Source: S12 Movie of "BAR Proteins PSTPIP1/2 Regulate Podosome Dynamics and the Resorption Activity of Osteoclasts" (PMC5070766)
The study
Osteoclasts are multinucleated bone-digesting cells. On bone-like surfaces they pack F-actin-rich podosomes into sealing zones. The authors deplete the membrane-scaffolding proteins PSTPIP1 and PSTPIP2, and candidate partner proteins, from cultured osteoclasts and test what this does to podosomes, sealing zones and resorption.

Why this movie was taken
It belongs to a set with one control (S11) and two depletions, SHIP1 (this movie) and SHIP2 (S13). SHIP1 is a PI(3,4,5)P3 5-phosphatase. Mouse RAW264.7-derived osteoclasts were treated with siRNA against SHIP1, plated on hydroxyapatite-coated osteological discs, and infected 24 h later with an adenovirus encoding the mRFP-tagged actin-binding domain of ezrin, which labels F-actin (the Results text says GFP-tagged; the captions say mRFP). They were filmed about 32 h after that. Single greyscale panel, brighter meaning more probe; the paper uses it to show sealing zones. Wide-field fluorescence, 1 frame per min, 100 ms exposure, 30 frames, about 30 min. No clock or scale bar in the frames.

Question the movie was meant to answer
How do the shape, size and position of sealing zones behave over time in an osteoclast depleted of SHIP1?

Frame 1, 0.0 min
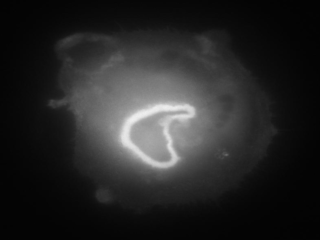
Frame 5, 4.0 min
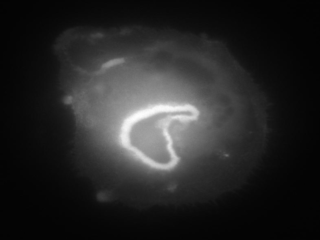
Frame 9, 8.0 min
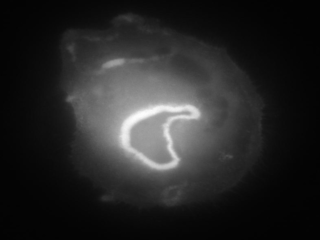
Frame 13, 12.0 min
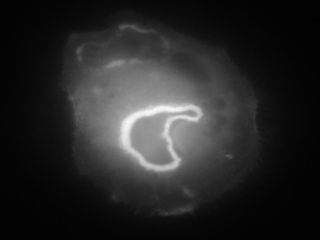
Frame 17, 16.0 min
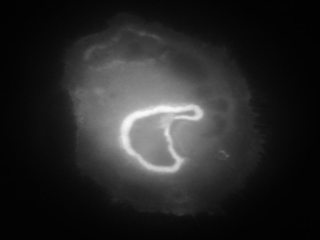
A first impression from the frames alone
One corner of the seal loosens and re-forms about every 2 to 4 min, always fraying toward the sealed side. Seen: the corner wall is diffuse or frayed at 0, 4, 6, 13-14, 16, 18, 20-21, 23-24, 27 and 29 min, with weaker fraying at 9 and 11 min. It is compact at 1-3, 5, 8, 10, 15, 17, 19, 22, 25-26 and 28 min. Clear F-actin fans spread into the sealed area, while the fold tip and broad flank stay sharp in the same frames. Known: podosome actin turns over within minutes and neighbouring cores can fluctuate together. Inference: the spacing looks quasi-periodic and localised, as if one hot spot repeatedly passes a threshold. One-minute sampling could alias a faster rhythm, so no true period can be given. The strictly inward fans would put loose actin beneath the resorbing compartment, which the notes do not explain.

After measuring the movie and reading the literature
One bend of an osteoclast seal repeatedly frays inward
In one bone-digesting cell lacking SHIP1, a single bend of its nearly motionless actin seal keeps loosening toward the enclosed area and tightening again within a minute or two, with no proven rhythm and no proof that SHIP1 loss is the cause.

What cannot be claimed comes first. The reported 2-4 min rhythm is not established: once the choice of site is allowed for, alternation has p = 0.17, or 0.06 for the corner's own value, and one-minute sampling cannot resolve it. Nor can SHIP1 loss be named as cause: there is one SHIP1-depleted cell and no matched static control. 

What is seen is local and clear. The outline of this sealing zone is almost fixed, yet at its re-entrant bend the wall opens into a loose fan on the enclosed side and is compact again one or two frames later. Wall-peak variation is 8.9 grey levels there, against 2.0-3.7 in six other segments, and corner sharpness does not follow theirs. In 6 of 7 frames with a clear wall loss at the corner the inner side gains actin; in one of these the outer side also does. Over the measured ring the raw count is nearly balanced, 113 inward and 91 outward, but where the wall is weakening it is 107 to 2; most outward gains are the wall tightening. 

Other movies show that inward spreading is not peculiar to this cell. With per-frame tracing, transient gains are 319:3 in the SHIP2-depleted ring and 300:46, 69:12 and 174:38 in three PSTPIP1-depleted rings. In the first, many of these accompany a brightening wall, so not all is fraying. Slower detrending brings the large PSTPIP1 ring to 144:122. A control ring in S8 also frays inward and re-forms on that side, at 30:4 or, for weakening wall only, 8:4, from one or two events. A moving control ring in S11 shows no bias, 52:68. So inward bias holds in 5 of 5 nearly static rings from three depleted cells, and controls split 1 of 2. 

The likely account is normal podosome turnover (inference). The nearest opened paper found core actin in human sealing zones oscillating near 100 s and locally synchronous while cores stayed in place. Expanding rings are known to lose podosomes along the inner rim, so an inner/outer difference is expected. A phosphoinositide pulse is possible but no lipid was imaged and the S8 ring argues against a need for depletion. 

The source measures ring diameter only, which cannot register this. What remains new is modest: inward dispersal with re-forming, recurring at one bend of a stalled seal. Whether it breaches the seal is unknown.

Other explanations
1. Mechanical weak point at the re-entrant bend. For: fixed site; the compact wall lies further outward. Against: S13 frays on convex stretches too. Probability 0.12. 
2. Phosphoinositide-driven actin pulse on the inner face after loss of a 5-phosphatase. For: SHIP2 sits at the inner edge of macrophage actin waves (review); the bias is strongest in S13. Against: a control ring in S8 also frays inward, PSTPIP1-depleted S2 does too, one cell per condition, no lipid channel. 0.1. 
3. Out-of-plane actin or a membrane fold in wide-field. Against: the wall loses peak as the fan appears; not excluded without confocal. 0.06. 
4. Focus or drift. Against: other ring segments stay steady. 0.02.

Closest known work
Nearest: PMC9255968 (opened, passages): human osteoclasts on bone, cores in place for 30 min, actin oscillation near 100 s, local synchrony within about 1 µm. Same: local minute-scale fluctuation in a stable seal. Left as new: transient inward dispersal with re-forming, recurring at one bend. 
PMC1779809 (opened, passages): RAW osteoclasts on bone at 1 min, high rate of dynamic reorganization; no hot spot or side preference in passages read. 
PMC3230604 (opened, passages): rings add podosomes outside and lose them along the inner rim; arrested rings keep one vinculin band. This makes an inner/outer difference expected. 
PMC12111861 (opened, passages): review, oscillating macrophage actin rings (166 s), SHIP2 at the inner wave edge. 
PMC5979552 (opened, passages): proposes actin waves behind sealing zones. 
PMC10202956 (abstract only): collective podosome waves.

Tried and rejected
A fixed rhythm: fails site-selection correction. Focus, drift, bleaching and repeated frames: rejected. Depletion-specific bias: not supported, since control S8 also frays inward (30:4 all gains, 8:4 frayed by per-frame trace; only 1-2 of 11 frames carry it). Control S11, moving: 52:68 all, 1:4 frayed by per-frame trace; 74:67 and 4:4 by fixed trace. My earlier comparison used a different contour method for S11 than for the others; repeating S13, S2, S11 and S8 with both methods kept the bias in S13 and S2. Large S2 ring under slower detrending is nearly balanced, 144:122, because slower outward loosening also occurs. In S13 most inward gains coincide with a bright, not falling, wall (frayed 74:0, brightening 128:1), so part of it is added actin and not fraying. Neighbouring cells in a count are not independent. Automatic skeletonising failed and was replaced.

